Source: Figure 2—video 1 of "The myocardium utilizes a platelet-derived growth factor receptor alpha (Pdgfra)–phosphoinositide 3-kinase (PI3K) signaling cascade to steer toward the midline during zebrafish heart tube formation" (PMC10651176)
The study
In zebrafish embryos, heart muscle precursors (myocardial cells) start on both sides and move to the midline to merge. The authors block PI3K, the enzyme that makes the membrane lipid PIP3, with drugs or a dominant-negative construct, and examine the effect on this process.

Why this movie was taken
To look at PI3K activity in living myocardial cells. A plasmid, myl7:PH-mkate2, was injected at the one-cell stage so that only scattered myocardial cells express it. The red protein carries the PIP3-binding PH domain of BTK; it is designed to move to plasma membrane where PIP3 is made. Left panel (A): control embryo in DMSO. Right panel (B): embryo in 20 µM LY294002 (LY), a PI3K inhibitor. Only red is seen in the frames supplied. Each image is a 3D reconstruction of confocal slices, starting at the 20-somite stage, stated interval 3.5 min. The printed clock runs from 00:00:00 to 00:33:00 (apparently 33 min). No scale bar is seen; orientation is not stated.

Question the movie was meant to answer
Where in the cells is the red reporter over time, and does this differ between the two treatments?

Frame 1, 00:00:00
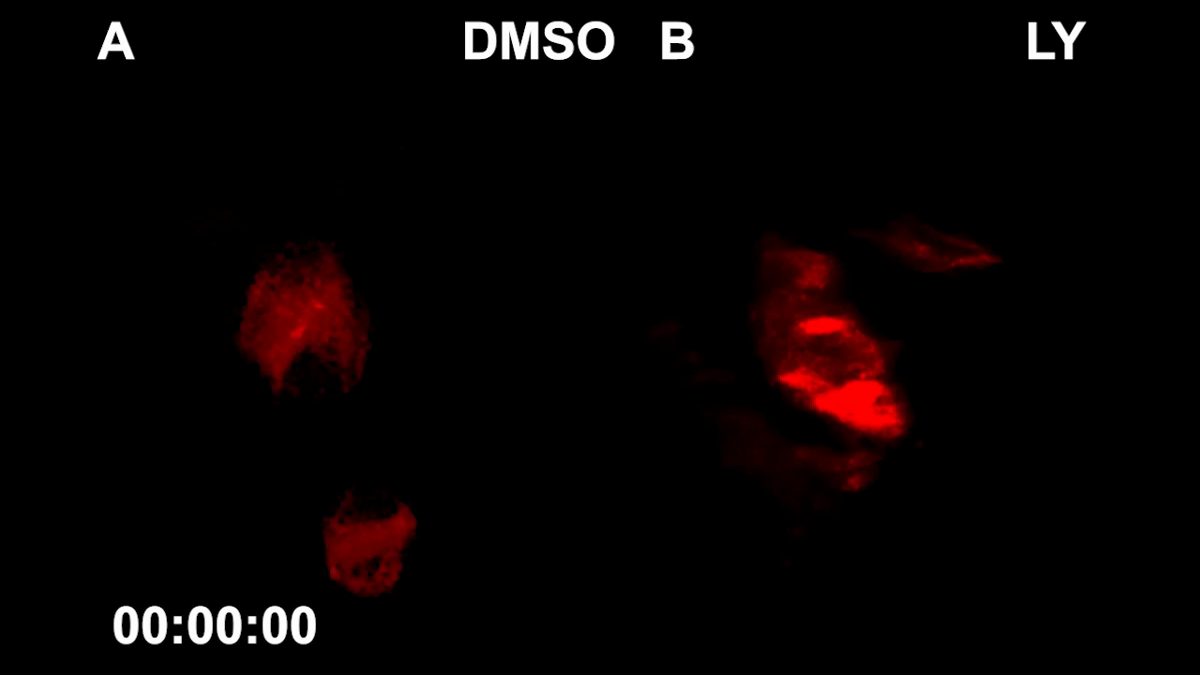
Myocardial precursors at the 20-somite stage are migrating as epithelial sheets from both sides toward the embryonic midline, where they merge to build the heart tube. In many migrating cells, receptor signalling activates PI3K, which converts PIP2 to PIP3 in the plasma membrane; PIP3 then recruits PH-domain proteins that can promote actin-driven protrusion. The BTK PH-mkate2 probe exploits this binding: it should gather at membrane where PIP3 is abundant and fall back into the cytosol when LY294002 blocks PIP3 synthesis.

At the start, the DMSO embryo shows two separate labelled cells or small groups, with reporter spread in a mottled pattern across their bodies, a few brighter streaks and dark areas that may be nuclei or other probe-poor regions. No distinct protrusion enriched in probe stands out yet. In the LY embryo, a cluster of labelled cells carries very uneven reporter levels, and a separate tapered cell has brighter margins, so some edge-associated signal is present despite the inhibitor. Mosaic plasmid inheritance probably explains much of the brightness difference, so total intensity cannot report PI3K activity; the informative measure is edge versus interior within one cell. The 3D reconstruction overlays membrane on cytoplasm, leaving that comparison unresolved here.

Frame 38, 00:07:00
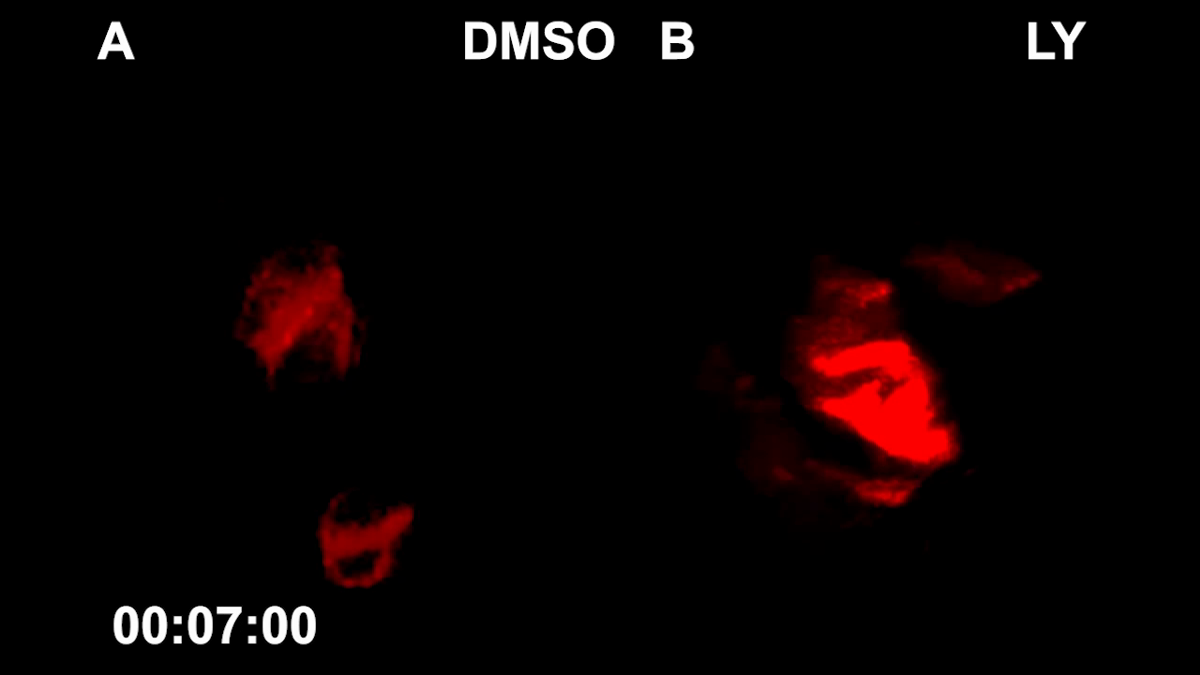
In the DMSO embryo, the reporter becomes more sharply partitioned within the cells. The lower cell or group now carries probe in a rim and a thicker band around a clear, probe-poor core, and the upper one concentrates it in a diagonal band and side strip. This would fit PH-mkate2 held at PIP3-rich membrane, but the core may simply be a nucleus excluding the probe, and no protrusion clearly extends.

In the LY embryo, the separate tapered cell turns from a narrow profile with two bright margins to a broader face, where a diffuse lengthwise streak crosses its body and bright probe remains along the margin near its tip. Edge signal is therefore redistributed rather than abolished, and a tilt of the cell explains the change better than falling PIP3. In a related movie of this study LY was given from bud stage to 20 somites; if the same was done here, inhibition was already established. Its neighbours in the cluster become much brighter, too fast for new reporter synthesis and maturation alone, so a change in depth or cell overlap is likelier, and saturation now hides their membranes. All labelled LY cells shift together, so tissue movement cannot be separated from embryo drift.

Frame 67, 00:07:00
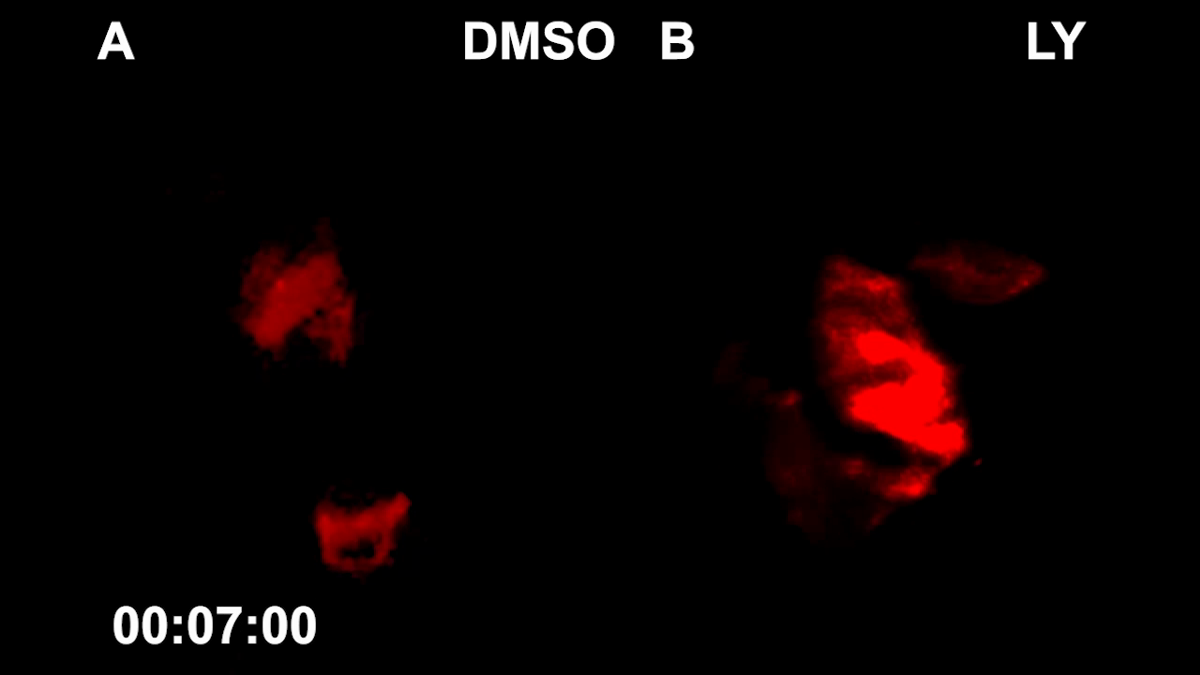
In the LY embryo, the reporter stays unevenly distributed: the tapered cell keeps its lengthwise streak and bright tip margin, now with a clearer thin border around a darker lower part. Such lines in an inhibited cell could be residual PIP3, but also a fold or thin edge of the cell seen in projection. In the cluster, the saturated cell's upper arm shortens while dimmer neighbours become clearer. Wild-type cardiomyocytes move without significant neighbour exchange (PMC5298878), so cells turning or changing depth is a likelier cause than sliding past one another or new probe synthesis.

In the DMSO embryo, the probe in the upper cell or group fills a broader diagonal band, with a faint narrow extension at its upper end that may be a protrusion. The lower one's probe-poor core shrinks, but the rim around it stays closed and its upper corners brighten. A rim that lasts could be membrane-bound probe or thin cytoplasm around a nucleus, so membrane enrichment remains unproven. Each embryo has advanced by one acquired volume, about 3 min, although the printed clock has not.

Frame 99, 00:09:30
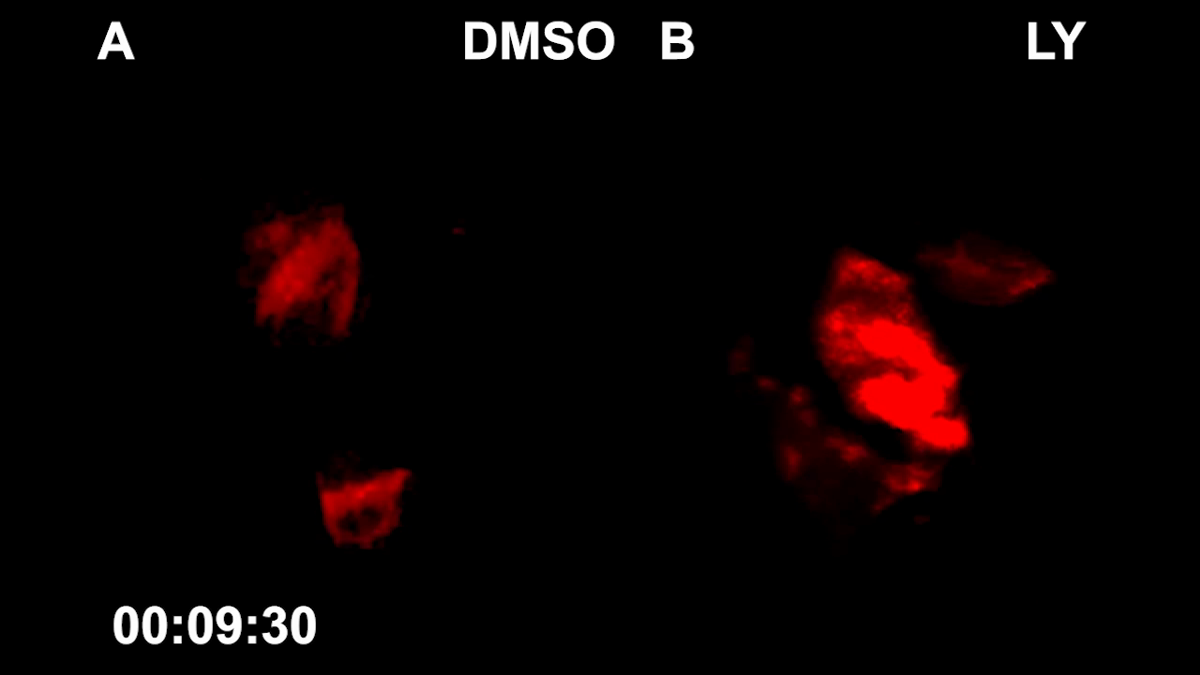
In the DMSO embryo, the probe now follows cell outlines more convincingly. The upper cell or group first shows its narrow upper extension more strongly, then draws it back to a blunt end within about 3 min, as a short-lived protrusion might, though a cell edge turning out of view would look the same. It also gathers its ragged side strip into a smooth, continuous edge, parted from the diagonal band by a darker gap. The lower one keeps a closed ring around its probe-poor core, with the strongest signal along its upper side and at its drawn-out corners. This is what PH-mkate2 held at PIP3-containing membrane could look like, although thin cytoplasm around a nucleus would also give a ring. Both groups shift the same way by similar amounts, so tissue movement or embryo drift is likelier than independent crawling.

In the LY embryo, the dim neighbours break up into brighter patches, and the tapered cell keeps an inner streak and a bright tip. The probe is therefore not uniformly cytosolic. The patches could be vesicles, folded membrane or overlapping cell edges; saturation still hides the brightest cell's membrane.

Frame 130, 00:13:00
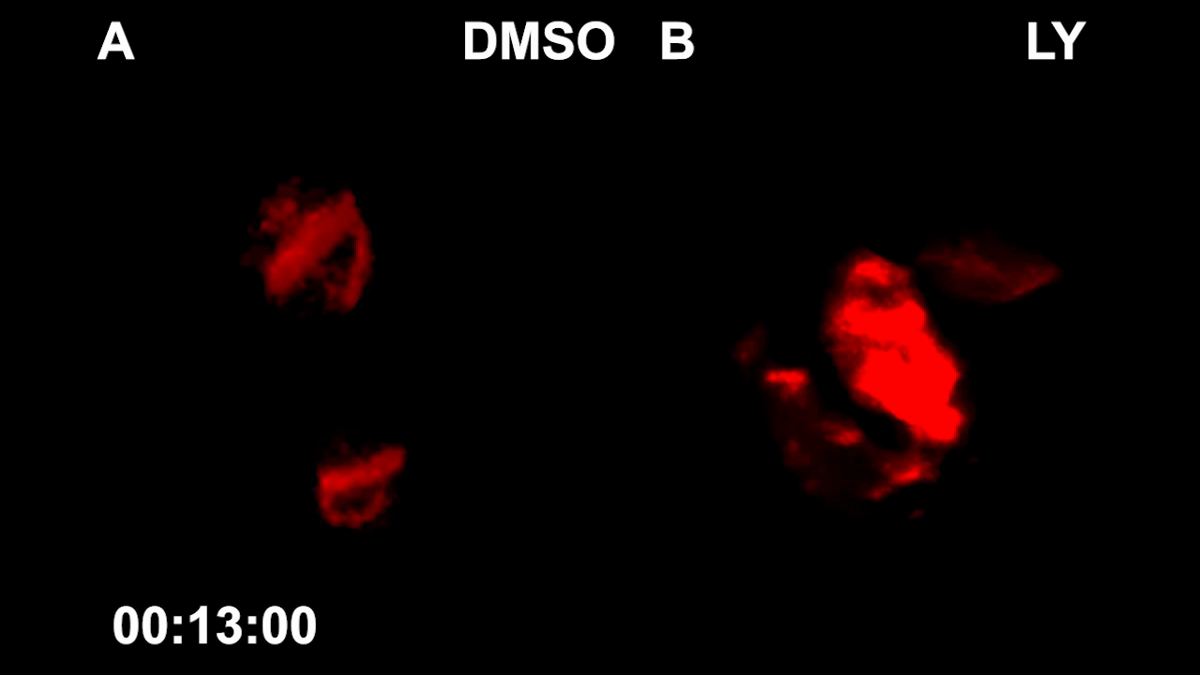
In the DMSO embryo, the myocardial cells keep their reporter in discrete bands and rims while changing shape. In the upper cell or group, a wider dark gap now separates the diagonal band from the outer edge, which bows outward into a loop. The lower one narrows its rim and gathers probe into a thick bar along its upper side, ending in a blunt corner. An outline that survives this reshaping supports membrane-bound PH-mkate2, but neighbouring cells or cytoplasm around a nucleus could still produce it. Both shift mainly in one direction, so drift or shared tissue movement remains likely, and the corner is not proven to be a protrusion.

In the LY embryo, the tapered cell keeps its lengthwise streak; only the bright spot at its tip dims, while the cell's average signal hardly changes. This is too small a shift to read as probe released into the cytosol, and a slight tilt would do it. In the cluster, saturated signal spreads, and a dimmer neighbour gains a compact bright bar, probably folded or overlapping cell edges rather than renewed PI3K activity.

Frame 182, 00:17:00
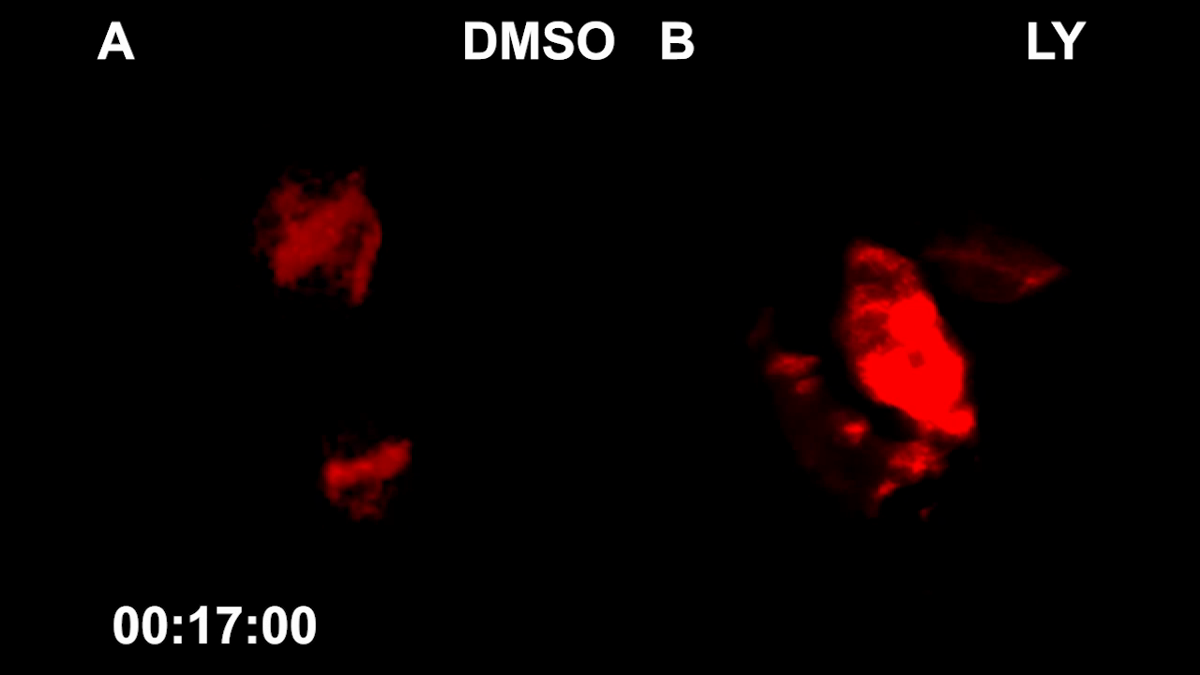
In the DMSO embryo, the myocardial cells keep probe along some edges while their outlines become less distinct. The lower cell or group retains its thick upper bar and blunt corner, while the rest of its ring thins and breaks up. In the upper one, patchy signal bridges much of the gap between the band and the outer edge, but both remain traceable; the outer edge straightens, and a small point rises where it nears the band. The lasting bar could be PIP3-rich membrane or a cell contact seen edge-on; the point may be a short protrusion, but one time point cannot show it growing.

In the LY embryo, the tapered cell keeps its fine streak and its tip brightens again, so the brief dimming there was not a lasting release of probe into cytosol. Saturation retreats from the upper part of the brightest region, exposing mottled signal rather than a clear rim; this part may be the brightest cell itself or a dimmer neighbour lying against it. Other neighbouring patches split and rearrange, more like cells turning or overlapping than changing PI3K activity. Labelled cells in both embryos shift only slightly, mostly together, so independent migration remains unresolved.

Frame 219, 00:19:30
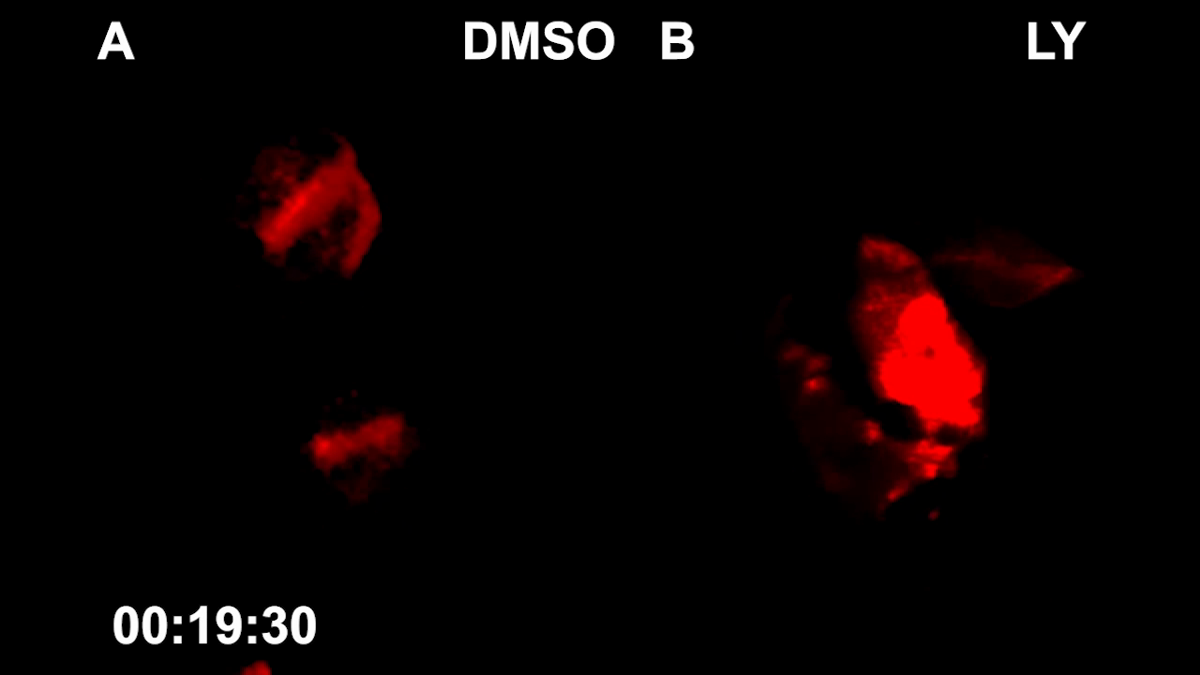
In the DMSO embryo, the myocardial cells again hold probe along a few persistent lines. In the upper cell or group, the gap reopens between the diagonal band and the bent outer edge, and the corner where they meet is drawn out into a short, curved point. A band that returns in the same orientation suggests a lasting structure, perhaps PIP3-containing membrane or a cell contact seen edge-on. The point has now lasted three volumes at about the same length, roughly a fifth of the group's width, while its tip changes shape. It may be a short protrusion, but it is not clearly growing. The lower one keeps its thick bar, while its ring briefly clears and then fades. Both move the same way, and new labelled material enters from behind them, favouring tissue movement or drift.

In the LY embryo, the saturated region becomes more compact without shrinking, and the dimmer part above it shows a grainy fill without a continuous rim, compatible with cytosolic probe. The tapered cell keeps its streak and tip, so edge-associated signal is not abolished. All labelled cells shift together.

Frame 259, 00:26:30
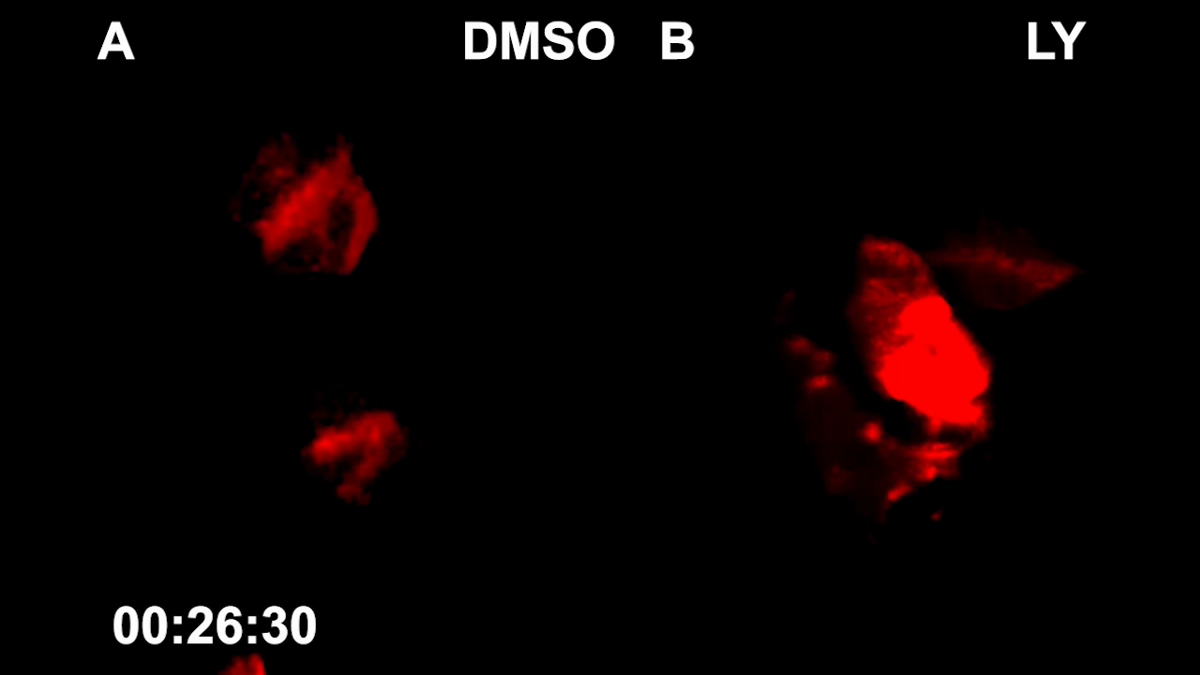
In the DMSO embryo, the myocardial cells redistribute reporter around probe-poor centres while barely changing position. The upper cell or group keeps its diagonal band and bent outer edge, but the band becomes broader and less crisp. A faint lower edge now joins them, enclosing a smaller dark oval. The lower one extends its thick bar into a curved side limb, making a hook, so the faded ring has partly returned. Membrane-bound PH-mkate2 could trace such outlines, as could cytoplasm around a nucleus seen from a changing angle. The point at the upper group's corner persists as a straighter spike, no longer curved, which suits a flexible protrusion. The ragged points beside it belong to a dim side patch present in earlier frames, so they are not newly grown.

In the LY embryo, the tapered cell's streak brightens into a nearly continuous line to the tip, while dim signal spreads out on both sides as the cell broadens. Its upper margin becomes ragged with a fine, faint spike. Neither change looks like probe simply returning to cytosol; a fold or ridge seen as the cell flattens would fit. The dimmer part above the saturated signal stays grainy without a clear rim. Labelled cells shift too little to reveal active migration.

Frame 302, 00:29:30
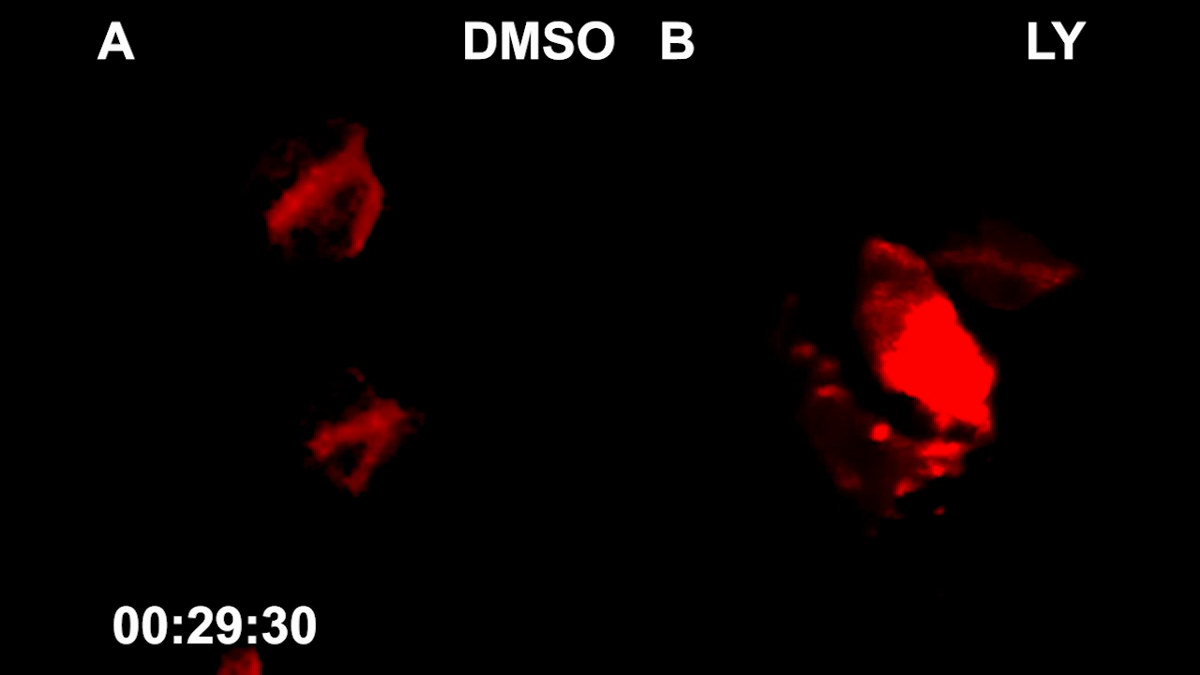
In the DMSO embryo, the myocardial cells again confine reporter to narrow outlines, and the candidate protrusion of the upper cell or group persists. The spike at the corner between its diagonal band and outer edge is now a thicker, blunt stub, about a quarter of the group's width long, while the dim side patch with its ragged points mostly fades. The lower one closes its hook into a triangular rim around a probe-poor core, while its upper corner frays and a fine, faint hooked thread appears just above it. PIP3-rich protrusions could look like this, but a filament or neighbouring cell edge turning into view could too. The stub is dimmer than the band, so it shows no special PIP3 enrichment.

In the LY embryo, the tapered cell keeps its bright streak and the faint spike on its upper margin, so thin extensions are not confined to DMSO, though none is as prominent as the stub. In a dim neighbour, a patch condenses into a bright, round spot; it could be a vesicle, a bleb or folded membrane. The dimmer part above the saturated signal stays grainy. Labelled cells hardly move.

